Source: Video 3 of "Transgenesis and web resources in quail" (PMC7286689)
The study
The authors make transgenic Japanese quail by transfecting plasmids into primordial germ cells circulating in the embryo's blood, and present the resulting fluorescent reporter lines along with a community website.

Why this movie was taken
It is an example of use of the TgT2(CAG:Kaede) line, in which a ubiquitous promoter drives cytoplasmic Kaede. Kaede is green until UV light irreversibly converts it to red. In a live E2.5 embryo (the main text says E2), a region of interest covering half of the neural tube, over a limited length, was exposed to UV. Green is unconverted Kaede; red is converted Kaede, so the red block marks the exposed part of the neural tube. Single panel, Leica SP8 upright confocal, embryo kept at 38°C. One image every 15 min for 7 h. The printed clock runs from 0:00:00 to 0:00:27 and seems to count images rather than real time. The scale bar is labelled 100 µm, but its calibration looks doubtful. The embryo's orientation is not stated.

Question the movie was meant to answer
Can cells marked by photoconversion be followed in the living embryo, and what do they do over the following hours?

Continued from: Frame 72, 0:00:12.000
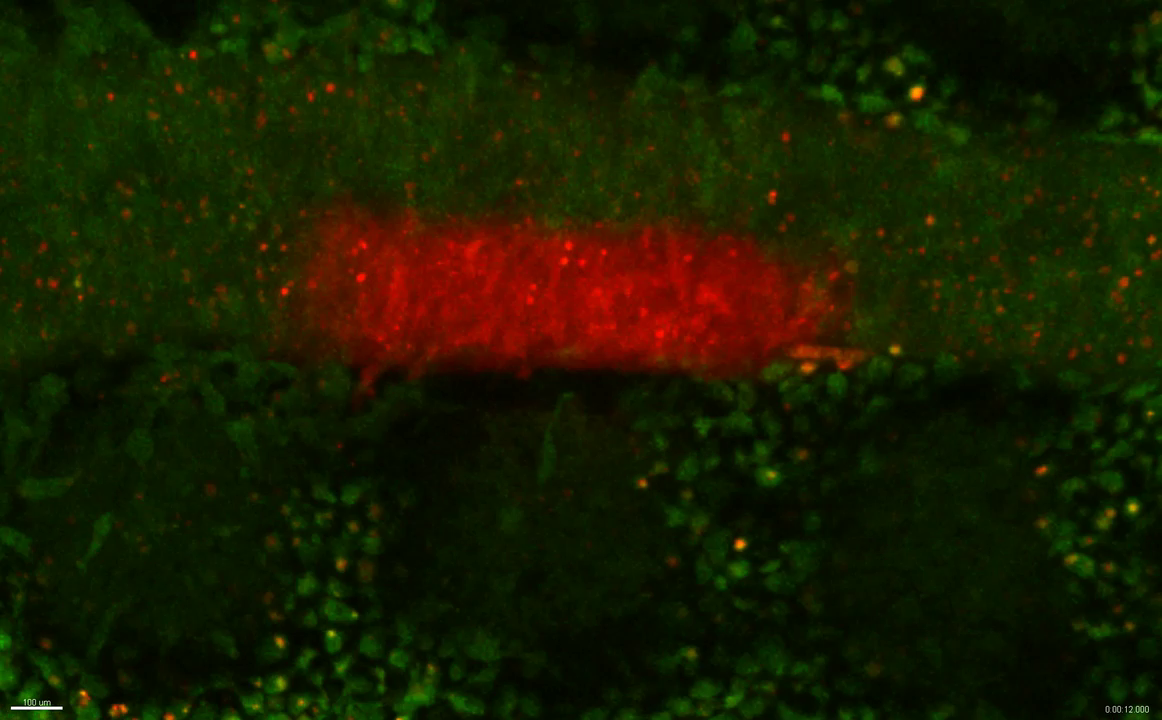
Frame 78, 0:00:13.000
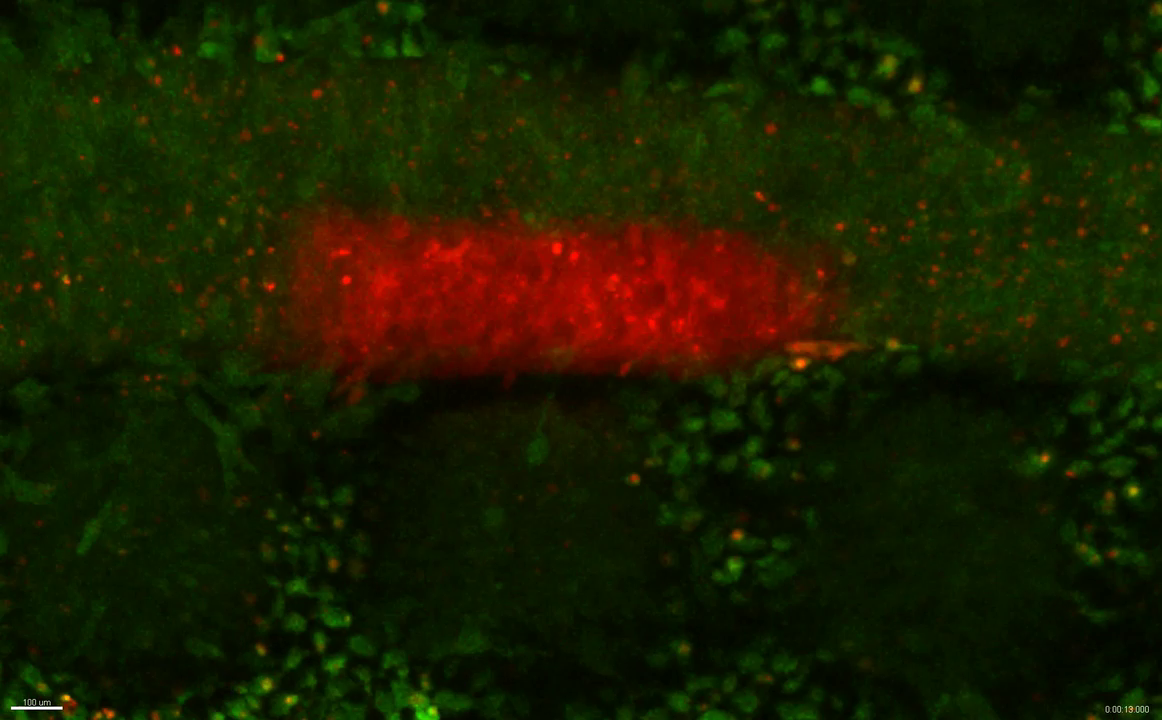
The marked cells at the tube's basal edge keep changing shape without clearly leaving. At the block's outer corner, the slanting process now resolves into a dimmer pair of oblique strands. They reach no farther into the flank, and their link to the block looks weaker. One cell splitting its protrusion, or two cells lying side by side, could look like this; separation is not shown, since a thin connection may lie out of focus. The smaller nub midway along the edge persists and looks more pointed, which favours a real basal protrusion over a momentary focus effect. A brighter converted streak has also appeared within the block's edge, nearer the two-form cells, perhaps another cell about to protrude.

The unmarked spindle over the probable somite has shortened into a teardrop, still trailing a thin process toward the tube. Drawing in its far end suggests active motility, although rounding before division is also possible. Another unmarked flank cell now looks long and branched, as probing crest or mesenchyme would.

The tube and flanks drift together, the marked sheet stays intact with no visible midline crossing, and the two-form corner cells remain flattened against its edge.

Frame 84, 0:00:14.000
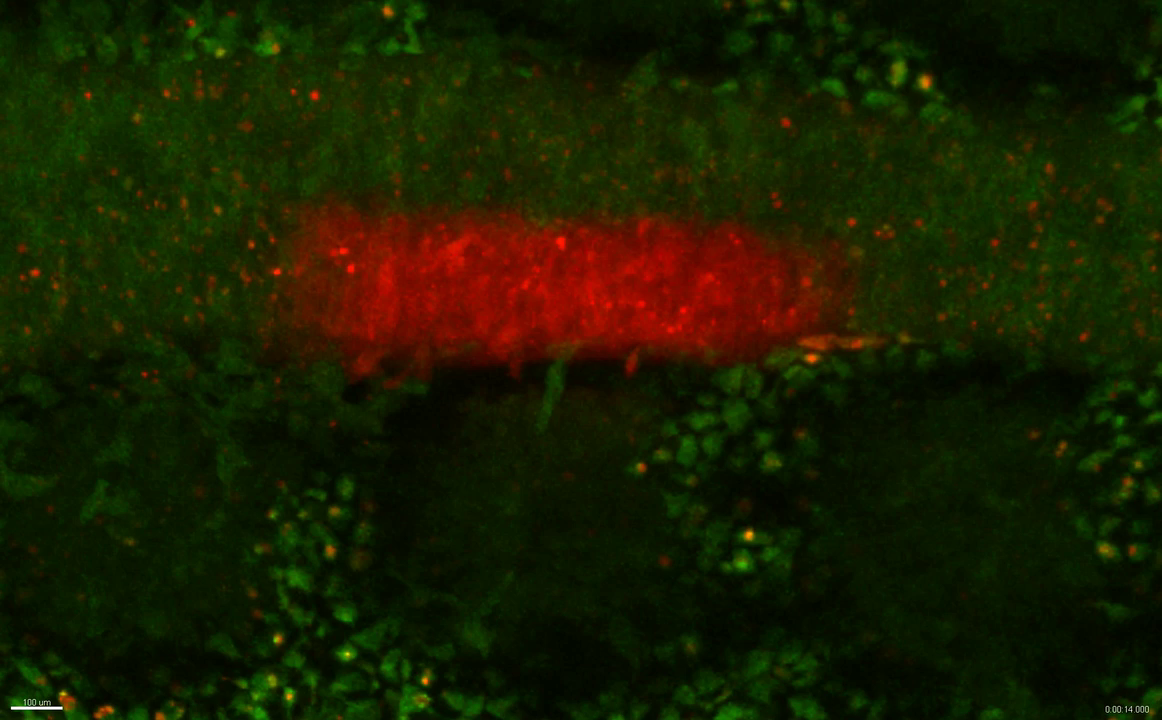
The most active cell this interval is an unmarked one: the teardrop over the probable somite has stretched back into a spindle and shifted toward the tube. It now spans the dark cleft and touches or overlaps the marked block's basal edge. Because it moved along the thin process that already pointed tubeward, that process was probably leading, not trailing as I wrote, and rounding for division is now less likely. Its unconverted Kaede rules out origin in the exposed cells; it is probably crest or mesenchyme crawling across matrix.

The marked cells also protrude more. The midway nub persists, and a streak previously within the block's edge, nearer the two-form cells, now projects into the cleft as a short spindle. At the opposite corner, several converted shapes mingle with unmarked cells. These could be crest cells delaminating or basal processes; a focus shift may have exposed them, and none is clearly detached.

The main sheet stays coherent, with no visible midline crossing.

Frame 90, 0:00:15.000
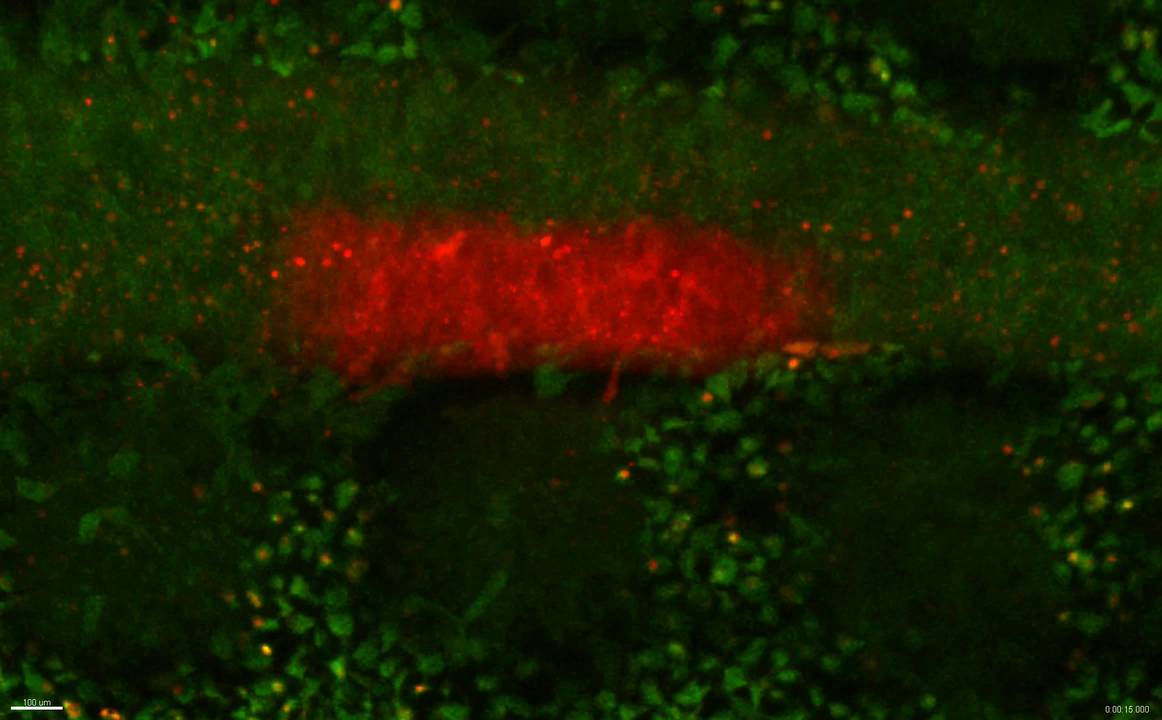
The clearest marked protrusion so far extends from the middle of the block's basal edge. The converted spindle that had just entered the cleft now reaches about one loose-cell diameter farther, even allowing for tissue drift. Its thicker end lies out toward the cells bordering the somite, and a thin stalk runs back to the tube. This shape fits a crest cell leaving the epithelium body-first while its tail is still attached. A long basal protrusion remains possible, because the link has not visibly broken.

The unmarked spindle has drawn in its far end and become a compact, angular cell in the cleft, pressed against the tube, with a short process along its edge. This supports crawling toward the tube and then pulling up the rear.

The midway nub no longer stands out, partly because the block's dim rim has returned, so it has not progressed. The converted shapes at the corner also remain attached or unresolved. The region shortens lengthwise by about 3%, again as a whole, and no marked cells visibly cross the midline.

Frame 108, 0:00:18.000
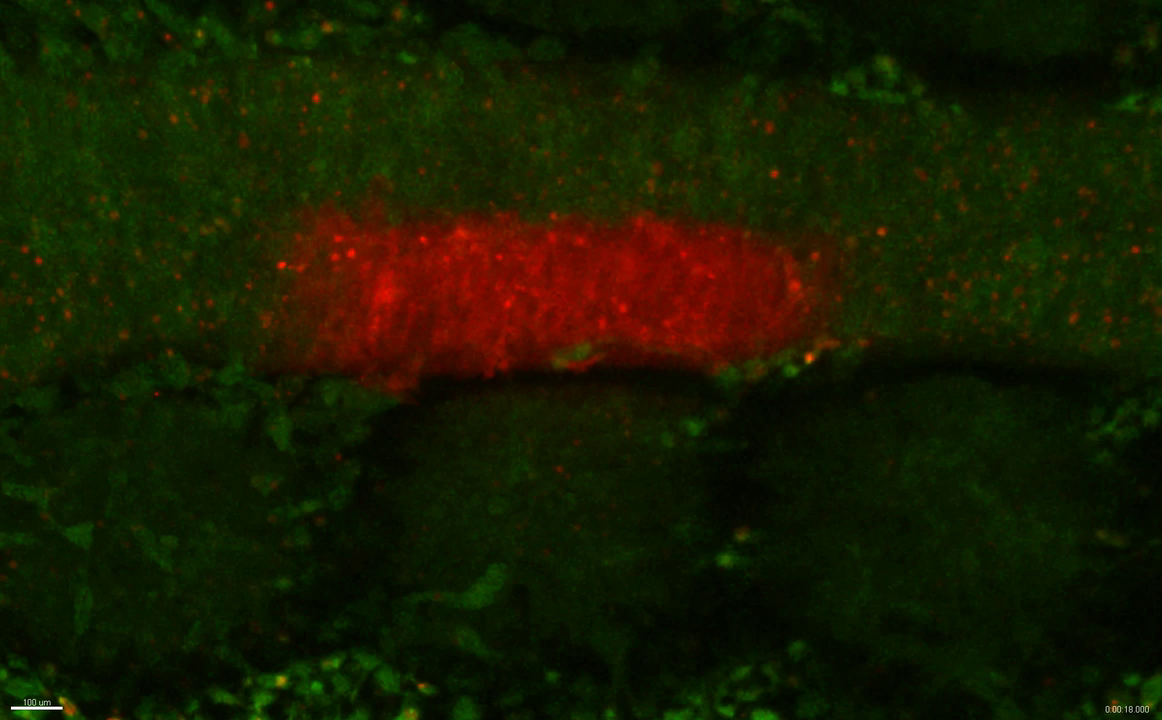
The marked cell most likely to be leaving has apparently pulled back or been lost to refocusing, so emigration remains unproven. Its spindle still spans the cleft for the first 15 of these 45 real minutes. By 30 minutes, only a compact converted oval lies at the same level within the tube's rim. By the end, a thin converted sliver lies flat against the basal edge beside the unmarked cell that had crawled there, which has also rounded and then flattened. Retraction followed by spreading on the basal surface could explain this sequence, but identity across it is uncertain.

Loose cells between the rounded somites largely vanish on both flanks, mainly in the last 15 minutes, so the section changed depth and may miss a distal process. The block's outer-corner spur has become a blunt, attached foot. A small converted tuft appears at the inner border, too faint to establish midline crossing.

Over the somite, an unmarked cell rounds and then elongates with a long process, consistent with motile crest or mesenchyme.

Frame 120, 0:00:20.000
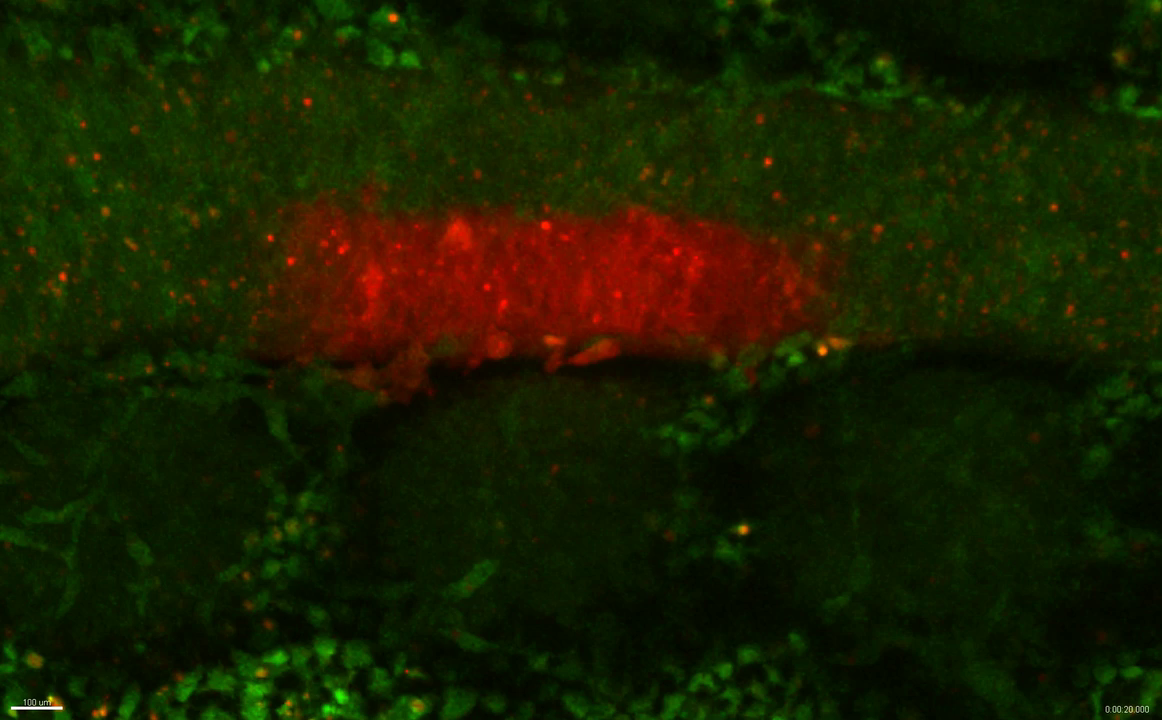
Several marked cells now look like individuals at the tube's basal edge, the strongest hint so far of delamination, though none lies free in the flank. The thin converted sliver thickens into a plump spindle along that edge, beside a smaller angular cell and a rounded one. At the outer corner, mostly in the second 15 minutes, the blunt foot becomes a lumpy cluster of several cell-like shapes next to unmarked cells. These could be crest cells emerging from the block, or crest already on the tube's surface and converted in the UV path. The cluster's mixed signal could be new unconverted Kaede or overlap with unmarked cells.

Loose cells return between the somites on both flanks from the first 15 minutes, so refocusing helped reveal these shapes. It may also have hidden the unmarked cell over the sliver, now no longer distinguishable.

Over the somite, the unmarked motile cell shortens its long process, becomes briefly fan-shaped, then forms a compact spindle. The faint inner-border tuft has not advanced, and the main sheet stays coherent.

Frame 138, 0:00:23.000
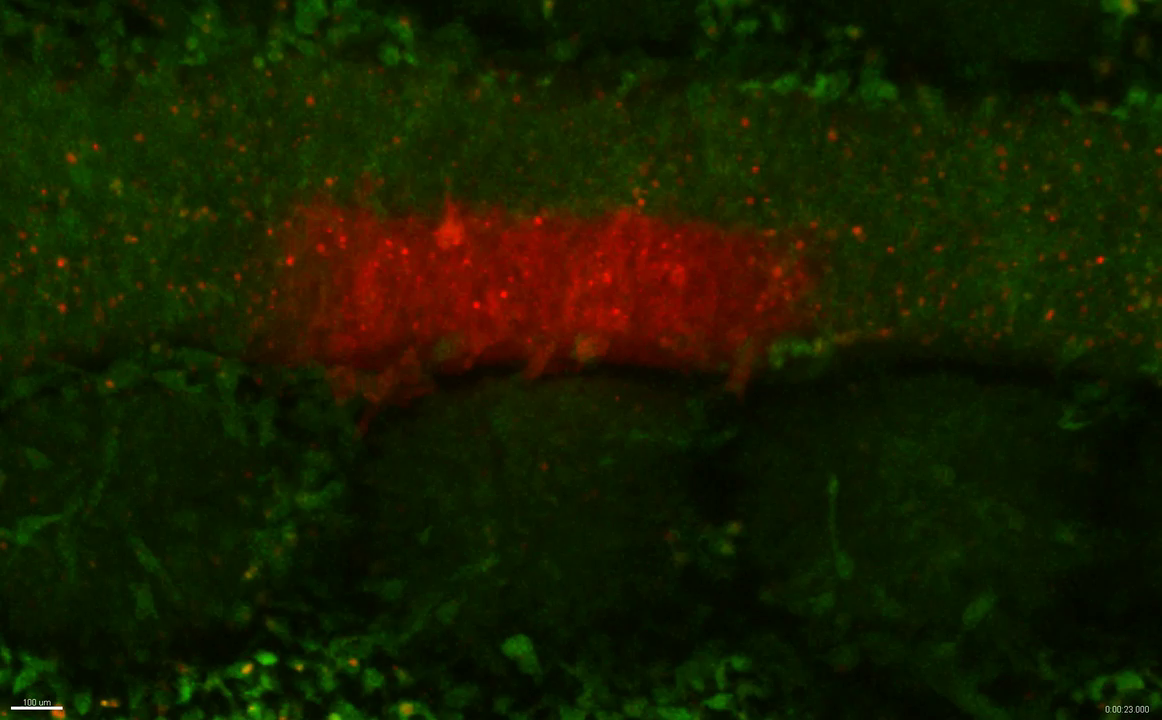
The marked cells keep probing from both borders of their block, but still none lies free in the flank. Beside the two-form cells, converted signal mixed with unmarked cells becomes an elongated slanting shape over the first 30 real minutes, then a clear process pointing into the gap between somites. It fits a crest cell starting along that cleft, but it still joins the tube. The outer-corner cluster likewise extends a thin process toward its own gap in the last 15 minutes.

The plump spindle rounds up into a compact cell against an unmarked neighbour and loses contrast, so it has not advanced.

By 30 minutes, a bright marked cell at the inner border has grown a pointed process toward the opposite half, and it is still there at the end. This is a better candidate for reaching the midline than the faint tuft, but its cell body stays put.

Loose cells between somites fade again, so some of this reflects depth. Over the next somite, an unmarked cell sharpens with a long process directed toward the tube.

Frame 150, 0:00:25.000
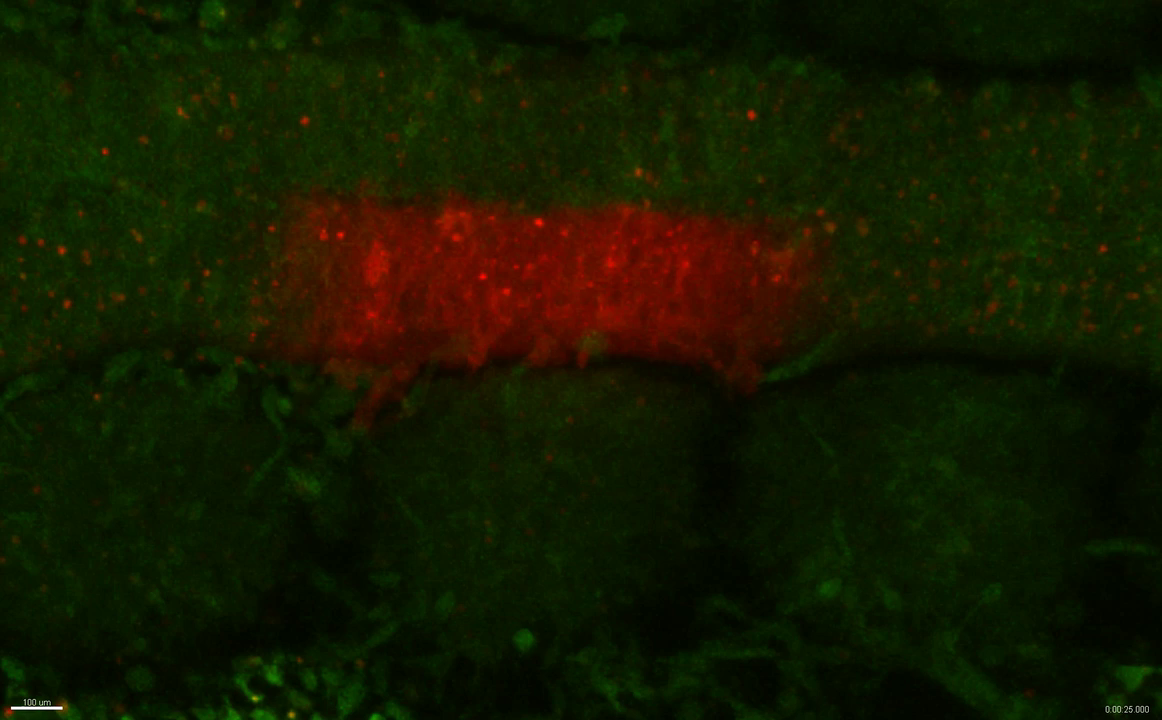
The marked cells at both outer corners now put more of themselves into the gaps between somites, though none has detached. At the block's outer corner, the thin process thickens over these 30 real minutes into a slanting, cell-wide shape. Its tip gets no farther, so a cell body may have followed its leading process, as a delaminating crest cell would. At the opposite corner, the narrow process becomes a broad, pointed foot. An unmarked spindle lying along the tube edge touches it in the second 15 minutes, perhaps a neighbouring migrating cell. The two-form pair, whose converted share had been falling, no longer stands out there; it may have made new Kaede, moved or left the section.

The inner-border process shortens in the first 15 minutes and disappears by the end, weakening my earlier candidate for midline crossing. It either retracted or left the optical section.

Small cells fade further on both flanks, so depth is changing again. The unmarked cell over the next somite dims with them, but a faint process from its position now points toward the tube's corner. Smooth branching bands beyond the somites become clearer, probably vascular endothelium. The main marked sheet remains coherent.

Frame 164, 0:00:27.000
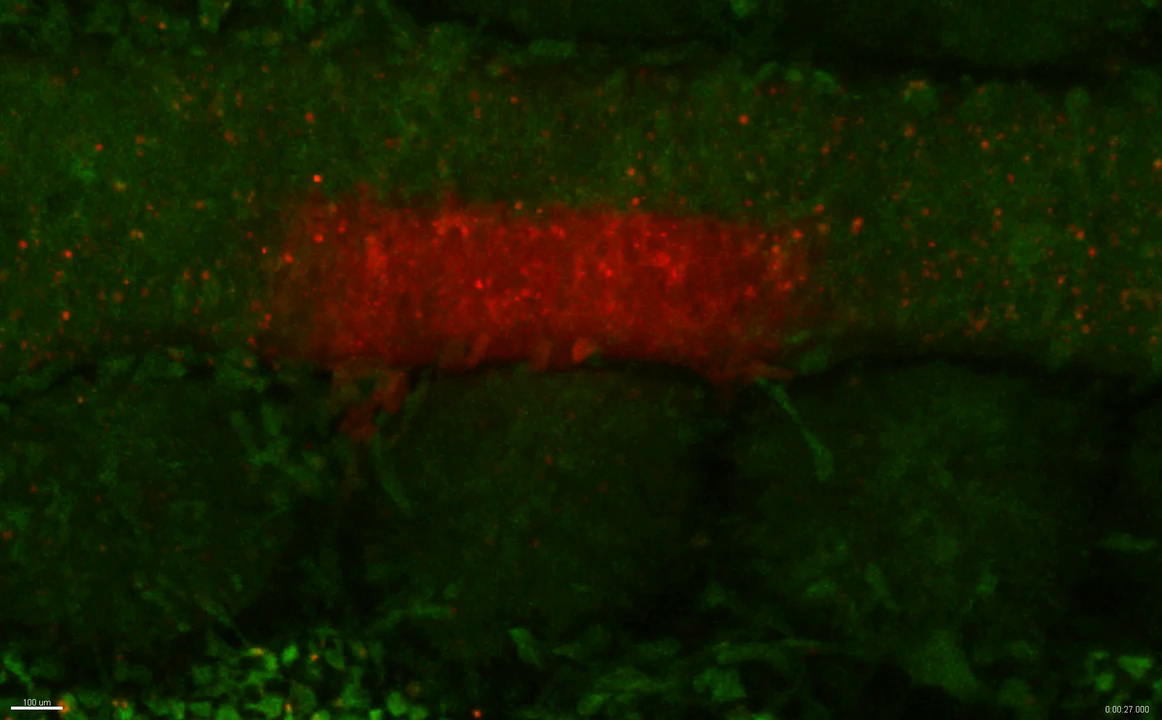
Several marked cells now lie beyond the tube's basal edge, the strongest evidence of emigration in the series. In the first 15 minutes, the outer-corner shape resolves into a mesh of cells with a dark cleft between much of it and the epithelium. By the end, a compact converted cell leads it, about three small-cell diameters out, with a faint strand running farther into the gap between somites. This fits crest delaminating and moving as a connected group, though links may lie out of focus, refocusing helped, and some cells may have been on the tube's surface when converted. An unmarked spindle beside the group stretches toward its tip.

At the opposite corner, the marked foot narrows along the tube edge to touch the unmarked cell still lying there, then broadens, with a faint strand toward its own gap. Over the next somite a second unmarked spindle sharpens, and its narrow end extends tubeward until it touches the foot. It lies where the earlier tubeward process pointed, so it is probably that cell advancing.

The inner-border cell briefly regains its pointed process after 15 minutes, so its earlier loss was partly focus. Still, the main sheet shows no midline crossing. Its unconverted Kaede has reached about 42% of the opposite half's level, double the starting share, so new protein is accumulating while the mark remains readable. Over seven hours, most marked progenitors kept their place, and only a few edge cells probably began leaving.

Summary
The neural tube wall is an epithelium of elongated progenitors. UV conversion gave one half of a short stretch a lasting Kaede label. From clock 0 to 8 (first 2 h) the marked progenitors held together as one patch, moving with the tissue, while flattened cells carrying both Kaede forms became clear at one basal corner (clock 3–7). Tube and flank lengthened together, by about 11% at clock 10 and still about 8% at the end, with jitter from tilt or focus. At clock 10–12 (2.5–3 h) a marked process reached beyond the tube at the other corner and kept reshaping. At clock 14–16 a spindle from the mid-basal edge crossed the cleft, then was no longer seen extended by 17–18. From clock 20 to 27 (5–6.75 h) edge cells became individually recognisable, and a small group extended into a gap between probable somites. Unmarked spindle cells of unknown type crawled over the somites. Throughout, the main sheet kept its borders, probably through junctions and basal attachments. Repeated focus changes explain many apparent arrivals and losses of cells, especially of the small, evenly spaced cells between the somites, which may be surface ectoderm.

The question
The movie answers partly. Converted Kaede clearly lets a marked population be followed in the living embryo: the block remains distinct from clock 0 to 27, almost seven hours. The mark is changing, though: its converted signal falls about 30% from its early peak, through dilution, turnover, bleaching or depth, while unconverted Kaede inside it climbs from about 19% to 42% of the opposite half's level, so new protein is being made. Most marked cells stayed in their half and stretch of the tube, without visible midline crossing. A few probably began leaving basally: compare the smooth edge at clock 0 with the process at 12, the attached foot at 18 and the cell group beyond the edge at 27. Full detachment, crest identity and individual lineages are not shown. Fifteen-minute sampling and drifting focus break cell tracks, and some emerging cells may already have lain on the tube's surface when converted.

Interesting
1. Marked cells extend farthest at the block's corners, beside gaps between somites (clock 10–12, 23–27). These gaps may be early crest routes, but confidence is low to moderate because the corners happen to lie there. Convert blocks centred at different somite positions, image z-stacks and stain for HNK-1 or Sox10.

2. Unmarked spindles over two different somites advance toward the tube: one reaches it at clock 12–15, and another touches a marked foot at clock 26–27. Moving toward the tube is unexpected for newly leaving crest. They may be crest or mesenchyme exploring both ways, or angioblasts, since in avian embryos a vascular plexus comes to envelop the neural tube (PMC4293145). Motility is fairly certain, identity is not. Convert single flank cells, track them every few minutes in 3D, then stain for HNK-1 and the endothelial marker QH1.

3. Marked protrusions appear, reshape and disappear, including the mid-basal spindle (14–18) and inner-border process (clear at 22–23, gone at 25, briefly back at 26). Edge cells might probe repeatedly before leaving, as chain-migrating crest cells extend and retract filopodia (PMC3367809), or the focal plane might miss them. Confidence is moderate for reshaping, low for true retraction. Use mosaic membrane labels with fast z-stacks, and perturb Rac activity or laminin adhesion.

